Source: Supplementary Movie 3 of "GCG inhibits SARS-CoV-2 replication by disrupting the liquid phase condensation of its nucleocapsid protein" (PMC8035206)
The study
The authors mix N protein with RNA, in the test tube and in cultured cells, and ask whether the two form condensates and what physical properties these have. They also compare N variants and test chemicals on this behaviour and on the virus.

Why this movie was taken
It is a fluorescence recovery after photobleaching (FRAP) test on purified components, with no cells. Recombinant N protein fused to mEGFP (green, reports where N is; 20 µM) was mixed with a 60-nt viral RNA (100 ng/µl; listed as Cy5-labelled, but only green is seen in the frames checked). The green round objects are N-mEGFP–RNA droplets. A selected region was bleached with a 488-nm laser pulse; the frames checked do not mark it. Single panel. Intensity was collected about every 1 s; the printed clock (top right, red) runs from 0 to about 3 min 5 s over 190 frames. No scale bar is seen in the frames checked.

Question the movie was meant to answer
After bleaching, what happens to the green signal in the bleached region and around it, and over what time?

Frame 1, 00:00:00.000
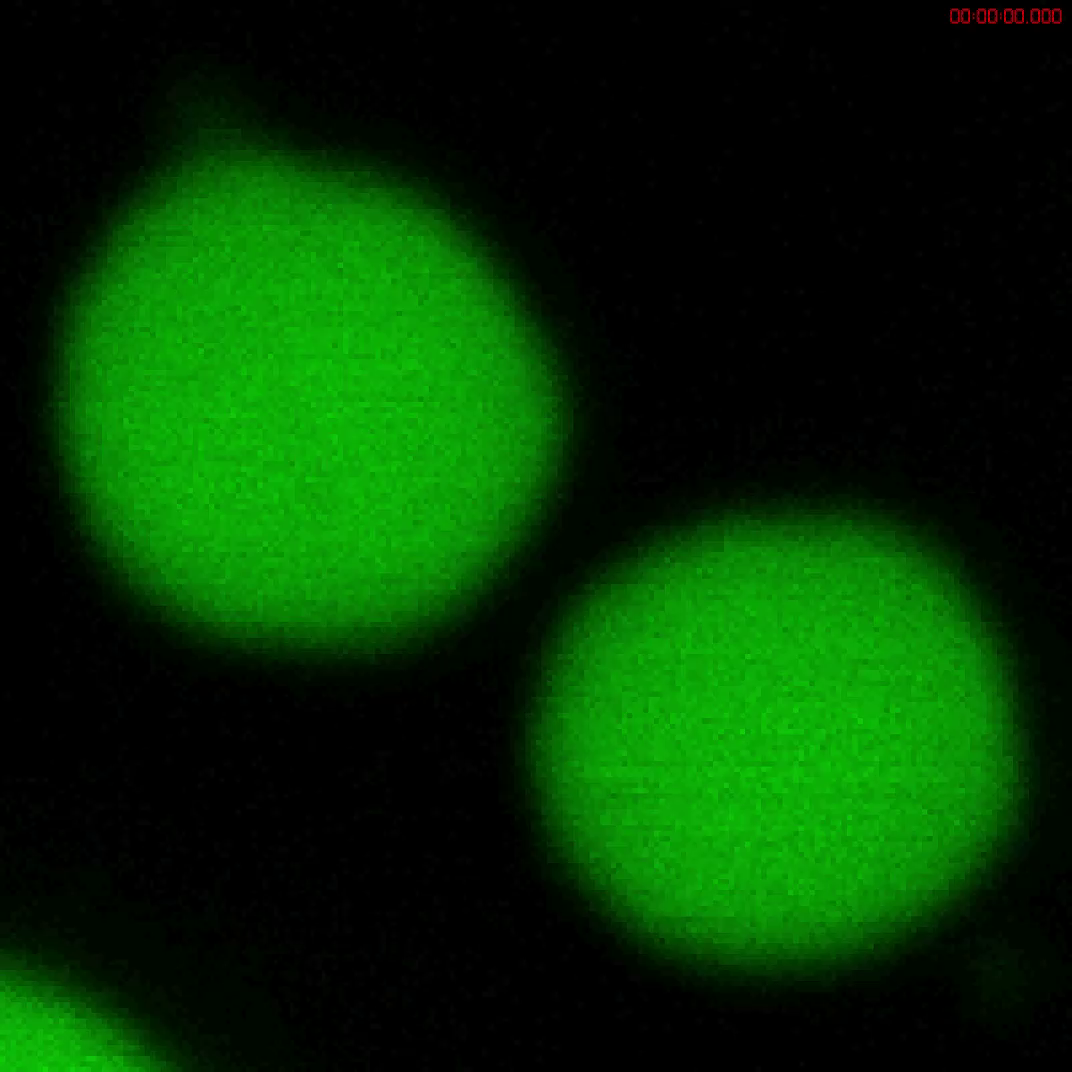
N protein and viral RNA have separated here into a dense, protein-rich phase surrounded by dilute solution. N is the coronavirus protein that packages the RNA genome. From other work, it has two folded domains, an RNA-binding one and a dimerising one, joined and flanked by three flexible disordered stretches (PMC7820290). One N dimer can therefore hold several RNAs, and one RNA several N molecules; many weak, reversible contacts of this kind can build a condensate without a membrane.

N-mEGFP fills two whole droplets and the edge of a third almost evenly, while the solution between them is nearly dark, so N is strongly concentrated in the dense phase. The RNA is not visible in this channel. One droplet is nearly round, as surface tension would favour. Its neighbour is slightly angular, with a faint bump at its margin, perhaps a small droplet attached or fusing slowly, though a still frame cannot tell. Roundness alone does not prove that the interior is fluid now.

No dark patch is present, so this looks like the pre-bleach state. Bleaching will destroy mEGFP fluorescence locally without removing N. Signal that returns by spreading in from brighter regions would mean unbleached N is moving, which would test whether N exchanges freely or is held in a lasting network. Some GFP can also switch back on by itself from a temporary dark state (PMC4169462), so where the signal returns matters as much as whether it does.

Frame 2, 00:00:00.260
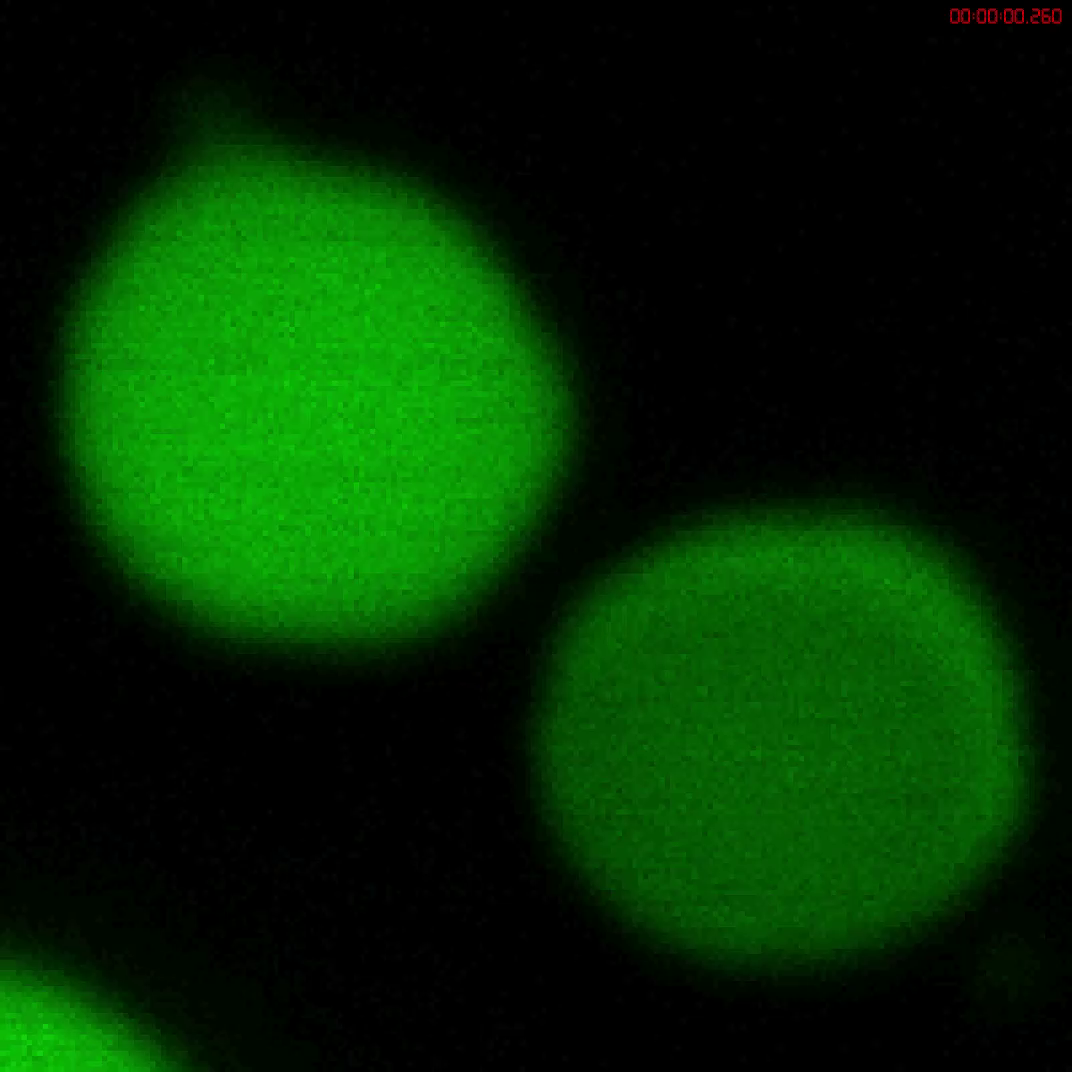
The laser is switching off much of the mEGFP in the rounder droplet without dispersing its N protein. Signal across nearly the whole droplet drops to a little over half, while its outline stays the same and the neighbouring droplet remains bright. The dense phase is therefore probably still intact, now holding a mix of fluorescent and dark N.

A brighter rim survives along the upper and right margins. Its lopsidedness suggests a bleach zone set slightly off-centre, though N entering from solution could add to it. The remaining interior glow probably means that bleaching is incomplete, and this one frame cannot say whether it is over.

Because so little of this optical section escaped, the rim can supply only limited refilling. Further recovery would need unbleached N from above or below, or exchange across the droplet surface with the N-poor solution.

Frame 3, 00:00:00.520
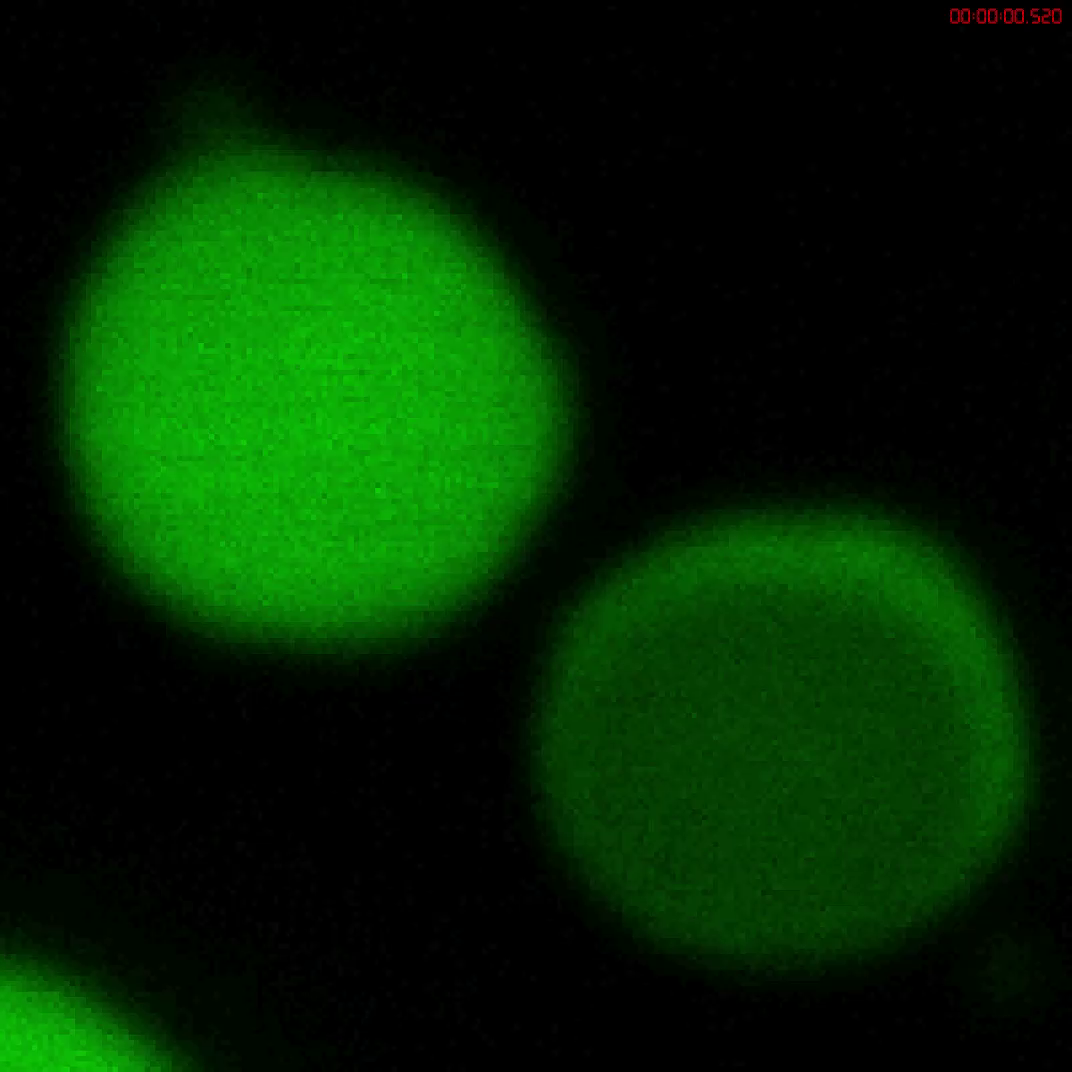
The droplet's mEGFP is still being bleached, so N is losing fluorescence faster than any bright N can replace it. The interior falls by roughly another third, while the outline holds, as expected if N stays in the dense phase and only its tag goes dark.

The upper and right rim keeps most of its signal and now stands out more clearly from the interior. This favours an off-centre bleach zone over N entering from solution. The rim is nonetheless dimmer than the neighbouring droplet, perhaps from stray bleaching light or some mixing with darkened N.

The persisting boundary suggests that N does not mix across the droplet within a fraction of a second, though ongoing bleaching could hide faster exchange. The neighbour stays bright, so it serves as an unbleached reference.

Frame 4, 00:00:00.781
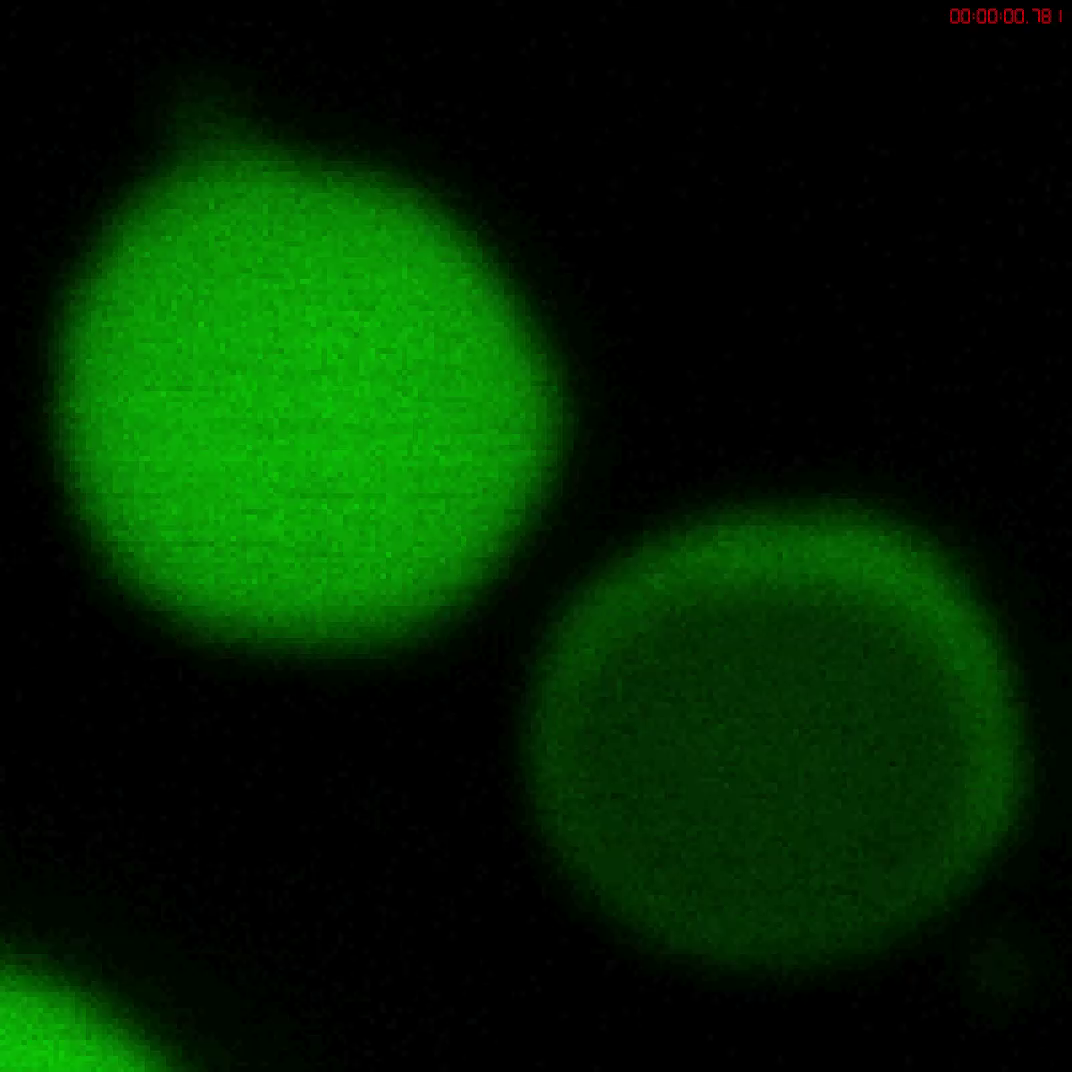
N-mEGFP in the targeted droplet is still being bleached, and N's movement is not restoring the lost signal. The interior dims by about another quarter, after losses of about 45% and then a third in the previous two exposures. Each exposure is therefore removing a smaller share of what remains. If a fixed share were destroyed each time and nothing came back, the share would stay constant; the easing could come from out-of-focus light, from mEGFP that goes dark only temporarily, or from a little resupply of bright N.

The upper rim dims only slightly and the right rim somewhat more, and their inner border stays in nearly the same place, so bright and darkened N have not mixed visibly across the droplet. The rim loss could be stray laser light or a little exchange with the interior. A fainter band now also shows along the left and lower margins, probably because the bleach zone falls just inside the droplet edge there too; N entering from solution is not excluded.

The droplet keeps its shape, and its neighbour stays bright. Recovery has not visibly begun.

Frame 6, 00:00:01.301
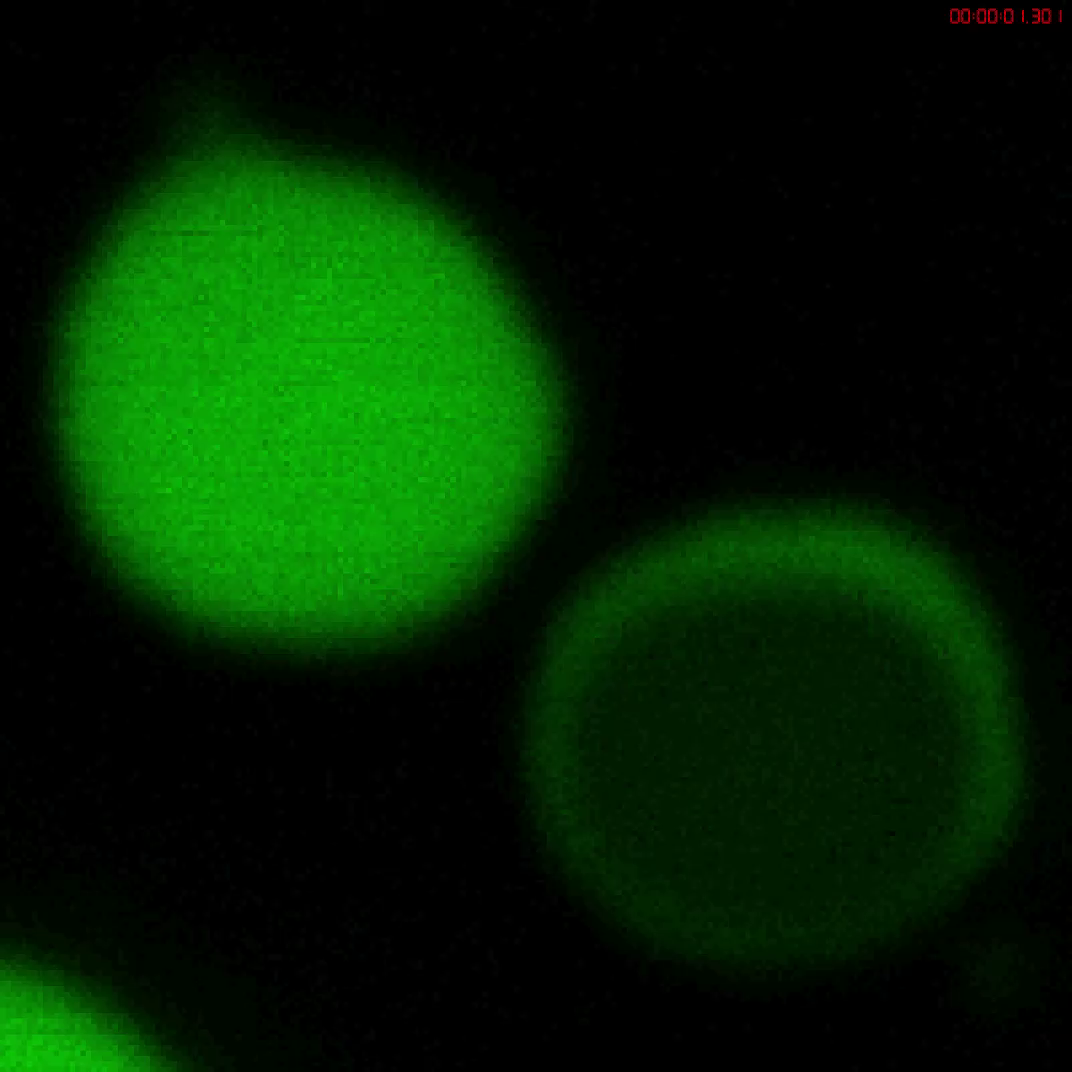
N in the targeted droplet keeps losing its mEGFP signal, with still no sign that bright N is refilling the interior. Interior signal falls by about two-fifths over these two exposures, to roughly a sixth of its starting level, so bleaching is still running about a second after it began. Each exposure now removes a little over a fifth of what remains, less than at the start, which could reflect a floor of out-of-focus light, temporary dark states of mEGFP or a little resupply of bright N; these frames cannot separate them.

A thin shell of brighter N now stands out around the whole droplet, including the left margin and, very faintly, the lower one. That shell has dimmed too, only less than the interior, so it is better read as N just outside the bleach zone than as fresh N gathering from solution. Its inner border has hardly moved, so N probably crosses little of the shell's width in a second, although continued bleaching could hide some inward diffusion. The droplet's unchanged outline again suggests that the N–RNA phase itself survives the laser.

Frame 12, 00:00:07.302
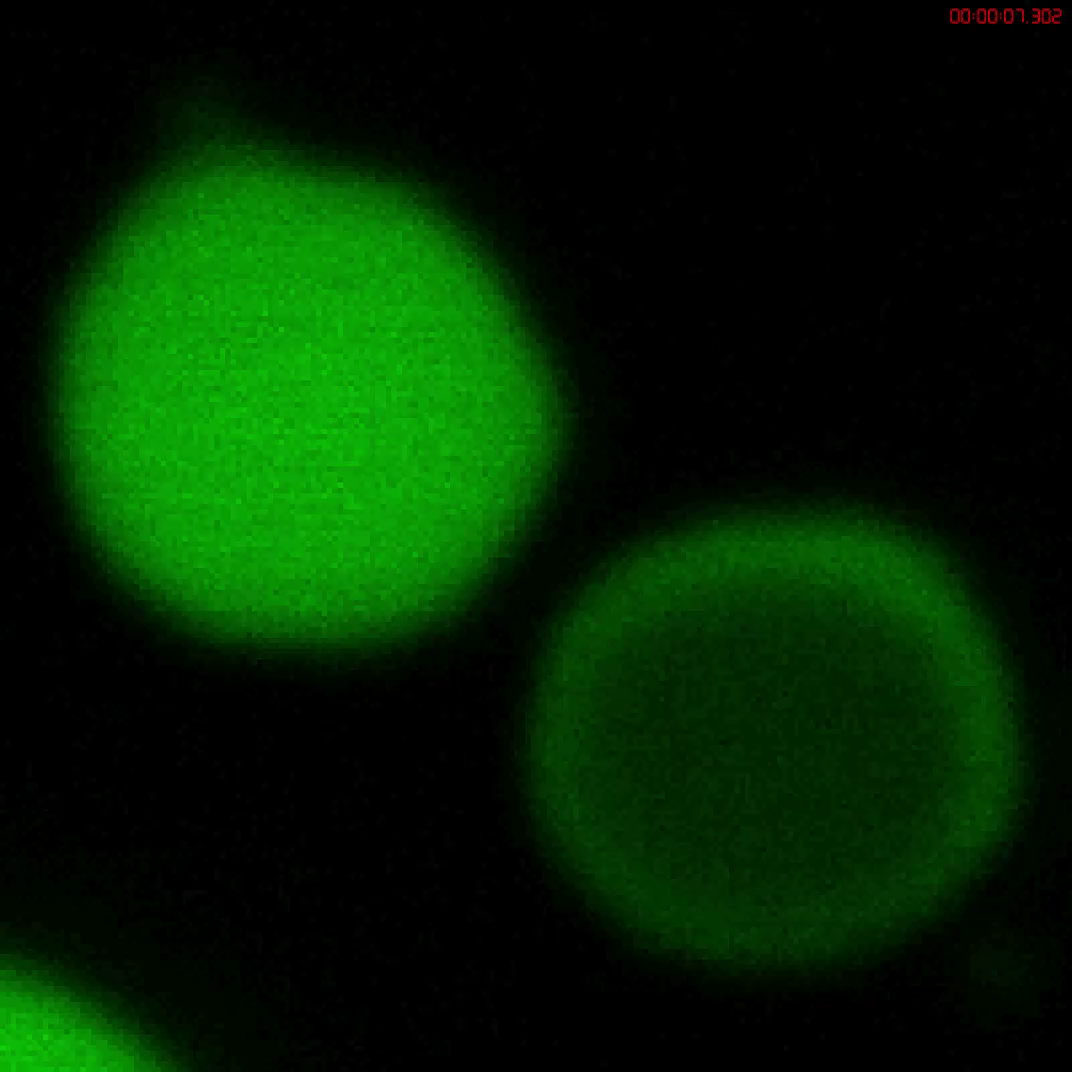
Bleaching has ended, and signal returns to the droplet in two steps. In the first second the whole droplet brightens by about the same amount, core and shell alike, and more than half of the core's gain over these six seconds comes then, before the shell's inner border has clearly moved. N diffusing in from the shell could not reach the core so evenly and so fast, so this step is probably mEGFP returning from temporary dark states, as GFP does on a scale of seconds in other work (PMC4169462). The neighbour does not jump with it, which argues against a change in illumination.

Bright N is also starting to move. Over the next five seconds the shell's inner border softens and shifts inward on every side, as expected if bright and darkened N are trading places by diffusion. Most of the interior stays dark, at under a quarter of its starting level, so N moves but is slowed, probably by repeatedly releasing and rebinding RNA and other N molecules.

The shell does not pay for this spread: all its sides brighten, the lower and left ones most. Simple mixing within this plane should have dimmed it, so some signal probably comes from elsewhere, either N entering from solution or bright N from above or below.

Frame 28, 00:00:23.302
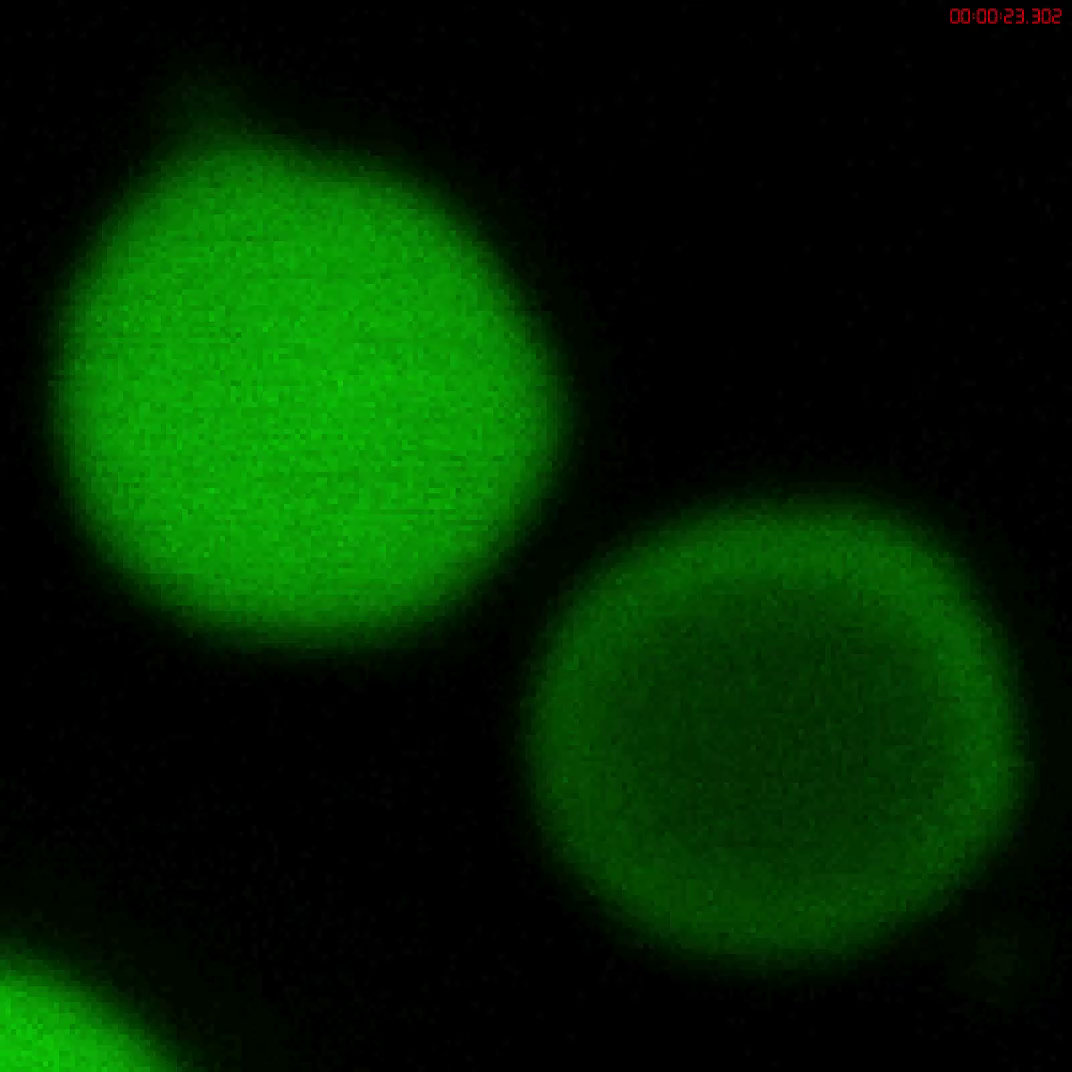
Bright N keeps moving into the bleached droplet, filling it from the margin inward. Over these 16 seconds the bright shell widens steadily, its inner border blurs further, and its lower part gains the most and its upper part the least, evening out the lopsided rim. The centre brightens by about a fifth but remains far below the neighbour, so N is mobile but slow to cross the dense phase.

No part of the shell dims as it spreads inward, so this plane is gaining bright N as well as mixing it. The gain is largest in and just inside the margin, which favours N crossing the droplet surface from solution. The core, however, rises evenly across a still flat floor, ahead of the spreading front. That part more probably comes from bright N above or below the plane, or from mEGFP still leaving dark states, than from the shell.

The neighbour shows no clear loss; it may be exchanging N too, but swapping bright for bright would be invisible. The bleached droplet keeps its size, as expected if N entering is balanced by darkened N leaving.

